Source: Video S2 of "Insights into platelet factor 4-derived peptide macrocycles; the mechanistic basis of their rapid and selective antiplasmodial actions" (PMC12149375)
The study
The authors treat live human red blood cells infected with the malaria parasite Plasmodium falciparum with macrocyclic peptides derived from human platelet factor 4 (called PDIPs), and examine how these act on the parasite and its host cell.

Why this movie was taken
It is the peptide-treated example, paired with a separate untreated control. A trophozoite-stage parasite inside a red blood cell was treated with 20 µM PDIP-3 and imaged immediately at 630× magnification. Green is PMII-GFP, GFP-tagged plasmepsin II, a soluble protein of the parasite's digestive vacuole. Grey is differential interference contrast (DIC), showing the red cell and the parasite; the vacuole contains a hemozoin crystal. Single overlaid panel. The printed clock (taken as min:s after treatment) runs from 01:30 to 10:55, about 2.8 s per frame. Scale bar 2 µm.

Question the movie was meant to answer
What happens over time to the GFP signal, the parasite and the host red cell after peptide is added?

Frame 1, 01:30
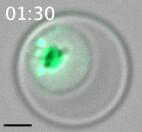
A *P. falciparum* trophozoite is living inside a human red cell, and at 01:30 its digestive vacuole still holds most of the PMII-GFP. The parasite takes up host haemoglobin by endocytosis and delivers it to this acidic vacuole (pH about 5.0–5.4 in other work [PMC10974218]), where plasmepsin II and other proteases cut it into peptides. The freed haem is toxic, so it is crystallised into hemozoin, the dark, light-absorbing bodies within the brightest PMII-GFP region.

Because the tagged enzyme is soluble, the vacuole membrane is what keeps it in place, and spread of GFP into the parasite would suggest that this barrier has failed. PDIPs come from platelet factor 4, which in other work enters infected red cells and lyses the digestive vacuole, so the experiment asks whether PDIP-3 does the same, and whether parasite and host survive it.

The parasite, roughly 4–5 µm across, keeps a clear rounded boundary. The red cell has a smooth, continuous rim, and its cytosol looks darker than the medium, as expected while it is packed with haemoglobin. Faint signal fills the parasite cytoplasm; this could be PMII-GFP in transit through the secretory pathway, out-of-focus light or early leakage. Three bright spots beside the vacuole carry strong PMII-GFP, so they are probably small compartments holding the enzyme, either transport vesicles or lobes of the vacuole, rather than plain lipid bodies. Peptide has already been present for about 90 seconds, so this is not an untreated baseline.

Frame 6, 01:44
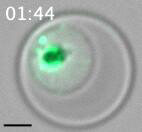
The digestive vacuole is still working as a closed, fluid-filled compartment: its hemozoin turns freely inside it while PMII-GFP stays concentrated around the crystals. Between 01:30 and 01:41 the main dark body swings from steeply tilted to nearly crosswise, and bright lumen then appears on both sides of it. The upper bright spot and the parasite outline hardly move, so the crystals are turning within the parasite rather than the whole parasite rotating.

In other work, such tumbling is typical of live parasites and stops when the vacuole is disrupted; its driving force is debated, with chemical propulsion by peroxide breakdown at the crystal surface one proposal. Here it suggests that PDIP-3 has not yet breached the vacuole membrane. The cytoplasmic signal does not rise, which argues against progressive leakage so far. The lower spot is no longer distinct from the vacuole's edge by 01:44, probably through overlap or a focus change, though fusion cannot be excluded. The red cell remains intact.

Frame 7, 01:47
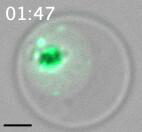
The host red cell has probably begun to lose its haemoglobin, while the digestive vacuole still holds its PMII-GFP. In these three seconds the host cytosol's darkness relative to the medium falls by about half, while the medium itself hardly changes. Haemoglobin absorbs light and raises the refractive index, so its escape would lighten the host interior and weaken the red cell's rim, as seen here. It would also bring the host cytosol close to the parasite's own refractive index, which explains why the parasite's boundary almost vanishes at the same moment. The red cell keeps its size and round shape, so protein is more likely leaving through lesions than through a collapsing membrane. A focus shift could weaken both outlines, but would not so readily lighten the whole interior; lasting pallor would settle it.

The vacuole's enzyme stays bright around the hemozoin and the cytoplasmic signal does not rise, so there is no sign that PDIP-3 has opened the vacuole membrane. The crystals shift slightly but hardly turn. The labelled bodies beside the vacuole are still separate from it, and faint PMII-GFP spots at the parasite's periphery may be small compartments in the secretory pathway.

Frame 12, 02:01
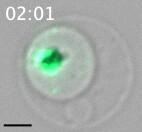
The host red cell loses the rest of its visible haemoglobin while the parasite inside stays sealed. The host cytosol lightens quickly, to about nine-tenths of the way to the medium by 01:52, and matches the medium by 02:01. The red cell's rim fades but remains round and continuous, as in a ghost leaking through small lesions. Meanwhile the parasite's outline, nearly invisible at 01:47, returns sharply with its DIC fringe reversed, now bright inside and dark outside. The host rim does not reverse with it, so focus alone cannot explain the change: the parasite was optically less dense than haemoglobin-rich cytosol and is now the denser body. The host membrane thus appears to fail first, possibly through PDIP-3, although light damage or prior fragility could contribute.

A round vesicle about 1.5 µm across becomes visible in the clearing cytosol and slides nearly 2 µm around the parasite, showing that the emptied host interior is fluid.

The digestive vacuole still retains PMII-GFP, and its hemozoin turns by roughly 20 degrees. The upper PMII-GFP body travels about 1 µm to the vacuole's edge between 01:47 and 01:58 and stays against it. It may be docking or fusing there, or may have been carried by the parasite's small shift as the host emptied.

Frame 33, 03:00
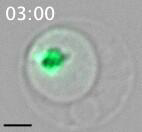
The host red cell remains a ghost, emptied of haemoglobin, while the parasite within it stays sealed. Over this minute the host cytosol stays indistinguishable from the surrounding medium and the rim never recovers, although it keeps its diameter. The parasite's edge stays crisp, so general defocus is unlikely. Escape through lesions in a membrane that has not collapsed would fit.

The parasite does not measurably swell: its edge stays at about 5.1 µm across, and the vesicle beside it stays near 1.6–1.7 µm. Loss of the host's haemoglobin has therefore not been followed by visible osmotic swelling of the parasite, so its own membranes probably still regulate its volume.

The digestive vacuole still confines PMII-GFP: its hemozoin keeps rearranging, from a crosswise band to a looser cluster around a bright centre, and the cytoplasm does not brighten. The vacuolar signal declines slowly, most simply by photobleaching. A small bright body drifts over 1 µm along the parasite's far side and is lost by 03:00. It is probably a mobile PMII-GFP vesicle leaving focus; its movement suggests the surrounding cytoplasm is still fluid.

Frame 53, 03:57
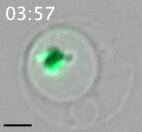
The parasite keeps its digestive vacuole sealed inside a host cell that has already lost its haemoglobin. For about 30–40 seconds the hemozoin moves little, its darkest part staying at one side of a bright lumen. The dark area then spreads across that lumen, and between 03:52 and 03:57 the crystals swing by about 40 degrees into a steep diagonal bar with PMII-GFP bright along its lower side. The slow phase was therefore not lasting arrest: the crystals can still turn, so the lumen probably remains fluid. Slower tumbling could be early stress, but pauses may also be normal. A small grey body at the vacuole's side stays where it is during the swing, so it is not part of the turning crystals; it may lie outside the lumen.

PMII-GFP stays concentrated in the vacuole without brightening the cytoplasm. The vacuolar signal itself declines slowly, but with no matching rise elsewhere, so photobleaching explains it better than leakage. A faint PMII-GFP spot near the parasite's edge appears and fades, probably a small compartment crossing focus.

The parasite keeps its size. Small bodies flicker in and out within the ghost beside it, perhaps parasite-made membranes in the host cytosol.

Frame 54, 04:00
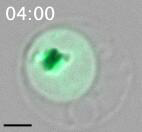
The digestive vacuole's membrane has probably just ruptured, about two minutes after the host red cell lost its haemoglobin. Within one frame, under three seconds, PMII-GFP signal in the parasite cytoplasm rises about fivefold, while the bright pool beside the hemozoin shrinks without vanishing. A soluble protein can diffuse across a cell this small in a second or so, so an abrupt breach fits better than slow seepage.

The parasite's total signal also nearly doubles in that single frame, so the rise is more than protein changing place. The best explanation is that GFP was dimmed in the acidic vacuole and brightens on reaching neutral cytosol; escape from the light-absorbing hemozoin would add to this. The flash therefore reports loss of the acid compartment as well as of its contents.

Apart from a thin halo of blur, the signal stops at the parasite's edge, leaving the ghost and the vesicle-like body unlabelled, so the parasite's bounding membranes still hold protein. PDIP-3 is the probable cause, but light damage remains possible. The hemozoin stays clustered and tilts only slightly, so whether tumbling has stopped is not yet clear.

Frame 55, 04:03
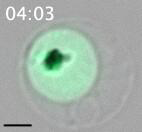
The digestive vacuole has now lost most of its concentrated PMII-GFP to the parasite cytoplasm, which confirms the rupture inferred at 04:00. The bright pool beside the hemozoin shrinks to a small remnant as signal through the rest of the parasite rises by about another 40% and evens out. The crystals look much darker, probably because less fluorescent lumen lies above and below them. This opposite change in the two compartments is what emptying predicts, and focus drift would not readily produce it.

Equalisation spans two frames, so the breach either began just before 04:00 or is narrow enough to slow the outflow. The parasite's total signal is now about twice its value just before the rupture, which supports GFP regaining brightness as it leaves the acid vacuole. The released proteases are probably now in the cytosol.

The parasite's edge still confines the protein, with none visible in the ghost beyond the blur halo. The hemozoin stays clustered and turns only a few degrees, but three seconds is too short to call tumbling stopped.

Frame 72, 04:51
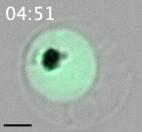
The digestive vacuole finishes emptying, and its hemozoin turns once more and then stops. The last concentrated PMII-GFP at the crystals' lower side fades mostly by 04:11, then more slowly until the cluster is almost uniformly dark. A narrow breach, or protein trapped between crystals, could explain this tail.

The cluster rotates by about 20 degrees toward upright between 04:03 and 04:20, then keeps the same tilt for the remaining half-minute. A brief settling followed by arrest fits a vacuole that has lost its fluid space, its membrane probably slack around the slightly more compact crystals; loss of the acidic chemistry could also remove the drive. An earlier pause lasted almost as long, so this still needs longer confirmation.

The parasite keeps its rounded edge. Its cytoplasmic PMII-GFP peaks at about 04:09, then declines evenly by roughly a tenth. Signal was fading at a similar pace while the vacuole was still sealed, so photobleaching is the simplest cause, and the boundary still retains protein despite the released proteases. A small unlabelled crescent becomes clearer beside the vacuole, perhaps an organelle coming into focus.

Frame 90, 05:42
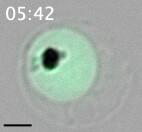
The digestive vacuole has stopped working as a fluid compartment, and the parasite around it remains enclosed. The hemozoin has kept almost the same tilt for about 80 seconds since 04:20, roughly twice the earlier pause, so a lasting arrest is now the better reading. The cluster becomes slightly rounder and more uniformly dark as the last glow at its lower side shrinks, consistent with residual PMII-GFP escaping and the emptied vacuole settling around its crystals.

Cytoplasmic PMII-GFP dims evenly and steadily, by nearly a fifth over this interval. The signal halves in about 160–180 seconds, close to the pace at which it faded before the rupture, when the vacuole still held it. Photobleaching is therefore the simplest explanation; digestion of the GFP, a pH change or slow leakage may add a little. No signal is visible in the ghost, though leaked protein would be diluted there, and the parasite keeps its size and smooth edge.

Beside the vacuole, the unlabelled crescent resolves into two small bodies by 05:34. An organelle may be fragmenting or rotating, but a slight focus change could also separate them.

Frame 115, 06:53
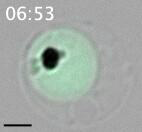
The parasite's internal damage now looks settled: its digestive vacuole stays inert, while its outer boundary still holds the released PMII-GFP. The hemozoin has kept nearly the same tilt for about two and a half minutes since 04:20, almost four times the earlier pause, which strengthens the case for lasting arrest. The last glow at the cluster's lower edge almost disappears, so little enzyme seems to remain concentrated there.

Cytoplasmic PMII-GFP continues to fade, by about a fifth, without a sudden drop. The vacuole lost most of its GFP within seconds, so a comparable breach of the parasite's boundary should empty it quickly. Gradual fading at an unchanged pace fits photobleaching better, although slow leakage or GFP degradation remains possible. The parasite keeps its size and rounded edge, with no sign of bursting or shrinking; its outline loses some DIC contrast, probably through slow focus drift.

The two small bodies beside the vacuole shift only slightly and do not divide further, which gives no support to my suggestion of a fragmenting organelle. The ghost and its vesicle-like body remain unlabelled.

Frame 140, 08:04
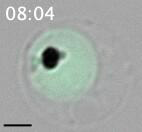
The parasite has settled into a state without visible recovery: its digestive vacuole stays inert, and its boundary still encloses the released PMII-GFP. The hemozoin has now held nearly the same tilt for almost four minutes since 04:20, and only its outline looks slightly rounder. The vacuole neither refills with PMII-GFP nor resumes tumbling, so the membrane has probably not resealed into a working compartment.

Cytoplasmic PMII-GFP fades by nearly another fifth, gradually and throughout the parasite, while the parasite keeps its size and round shape. That still fits photobleaching best. Slow leakage cannot be excluded, because the ghost would dilute any escaping protein below detection.

The two small bodies beside the vacuole become fainter, and from 07:53 the gap between them and the hemozoin is less clear. A small drift or focus change would explain this, so it is not evidence of fusion or breakdown. The ghost and its vesicle-like body remain faint and unlabelled.

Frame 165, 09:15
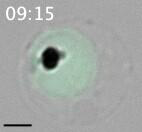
The parasite's digestive vacuole stays inert, and its outer boundary still encloses PMII-GFP. The hemozoin keeps its tilt, so the arrest has now lasted almost five minutes since 04:20.

Cytoplasmic PMII-GFP fades by about a fifth, no faster than before, so photobleaching still accounts for it. The parasite's DIC edge also loses contrast steadily until it is almost invisible at 09:15, while its diameter hardly changes. Leakage of cytosolic protein and solutes could in principle do this, by bringing the parasite's refractive index toward that of the ghost. However, the ghost's own rim changes from a bright line to a thin dark one over the same stretch of the movie, and it has no protein content left to lose. One slow focus drift through the cell explains all these outlines, so the softened edge is not good evidence of leakage, and abrupt rupture remains unlikely.

The small bodies beside the vacuole blur further and one now seems to touch the hemozoin, probably by overlap or focus change.

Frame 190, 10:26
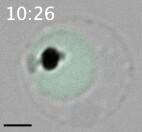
The parasite's state does not visibly change: its digestive vacuole remains inert and its outer boundary still holds PMII-GFP. The hemozoin keeps its tilt, extending the arrest to about six minutes since 04:20. Cytoplasmic PMII-GFP dims by about a seventh and stays even, still best explained by photobleaching.

From about 09:30 the parasite's edge returns with a reversed fringe, a dark inner band and a bright outer one, and the ghost's rim becomes easier to trace as a thin dark line. A lysed cell would not regain haemoglobin, and the host interior still matches the medium, so slow focus drift is the simplest cause; a leaking parasite should not regain edge contrast. The ghost's membrane is still largely in place around the parasite.

The small bodies beside the vacuole now appear as one elongated body at the parasite's edge, probably through the same refocusing.

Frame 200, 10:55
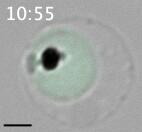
The parasite ends the movie unchanged: its digestive vacuole is inert, and its outer boundary still encloses the released PMII-GFP. Over these 29 seconds the hemozoin keeps its tilt, bringing the arrest to about six and a half minutes since 04:20. The cytoplasmic signal stays even and dims slightly, to about 30% of its peak, and the parasite's edge and the ghost's rim are slightly crisper at 10:55. A parasite steadily leaking its contents should keep losing edge contrast, so this again favours focus drift.

In this cell, then, the host lost its haemoglobin first, the vacuole ruptured abruptly about two minutes later, and the parasite's bounding membranes still held protein when recording stopped. That order would fit PDIP-3 acting selectively on membranes. The paper's companion movie, apparently the untreated control, limits this: its host cell also lyses in the same way, but only after more than six and a half minutes of imaging, so host lysis is not specific to peptide. Its vacuole releases no visible PMII-GFP before bleaching, and its hemozoin keeps moving even after host lysis, which makes vacuole rupture the better candidate for a peptide effect. Lasting vacuole failure probably means the parasite is dying, although the movie does not measure viability.

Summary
The parasite digests host haemoglobin in an acidic vacuole whose membrane confines PMII-GFP and the hemozoin crystals. From 01:30 the crystals tumble in a lumen that retains the enzyme. Between 01:44 and 02:01 the host red cell loses its haemoglobin: its cytosol lightens to match the medium, about half of the change within three seconds, and stays that way to the end. Its rim fades without shrinking, and the parasite's edge fringe reverses by about 01:52 while the host rim's does not, as expected if the parasite has become denser than its surroundings.

The digestive vacuole stays closed for two more minutes, with hemozoin still able to swing about 40 degrees at 03:52–03:57, then ruptures abruptly. PMII-GFP fills the parasite from 04:00 and peaks at about 04:09, leaving a remnant that takes minutes to disappear. Total signal more than doubles, so GFP probably also brightened on leaving acid. The hemozoin turns a further 20 degrees or so, then keeps its tilt from about 04:20 to 10:55. The parasite stays rounded and near 5 µm across, and its boundary still encloses PMII-GFP. That signal falls to about 30% of its peak, halving every three minutes or so as it did before the rupture, which fits photobleaching. The late fading and reversal of outlines fits focus drift.

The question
The movie answers this partly. It is clear for the GFP: PMII-GFP is concentrated in the digestive vacuole through 03:57, then redistributes through the parasite from 04:00 and does not return. The parasite loses a working vacuole but neither bursts nor visibly releases PMII-GFP through 10:55; slow leakage cannot be excluded, and viability is not measured. The host lyses about two minutes before the vacuole does, while its membrane remains traceable.

Cause is less clear. In the paper's companion movie, apparently the untreated control, the host cell lyses with the same optical signature at 06:40–06:51, so host lysis does not require peptide; infected cells are known to be light-sensitive [PMC11937545]. It came far earlier here, 17 seconds into the recording, which fits a peptide effect but compares only one cell with one. No PMII-GFP spreads through that other parasite before its signal bleaches away, and its crystals keep moving to the end. Vacuole rupture with lasting arrest is therefore the stronger candidate for a PDIP-3 effect, although there is no pre-treatment baseline.

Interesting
1. The host fails about two minutes before the vacuole. PDIP-3 may permeabilise the red cell directly, or speed up a lysis that light alone can cause. I am confident of the order, unsure of the cause. Track haemoglobin absorbance and an external dye in many cells, with untreated, light-only and peptide-without-light groups.

2. Tumbling persists after host lysis, in this cell and in the companion cell, but stops about 20 seconds after vacuole rupture. The crystals may need a closed, fluid, acidic lumen. The arrest, lasting six and a half minutes, is clear; its mechanism is uncertain. Compare PDIP-3 with agents that only raise vacuolar pH, imaging a pH probe and the crystals together.

3. The parasite's total GFP signal nearly doubles in the frame of rupture. Loss of acid quenching is the likely reason, but escape from hemozoin's shadow would also add light. I am confident of the rise, moderately sure of the reason. Repeat with a pH-insensitive tag.

4. The vacuole opens within seconds while the parasite's boundary holds protein. Peptide may accumulate to a threshold in the vacuole, or the membranes' lipids may differ in susceptibility. I am confident in the gross retention, unsure of the selectivity. Follow labelled PDIP-3 with separate cytosolic and parasitophorous-vacuole reporters, and test synthetic membranes of different lipid composition.

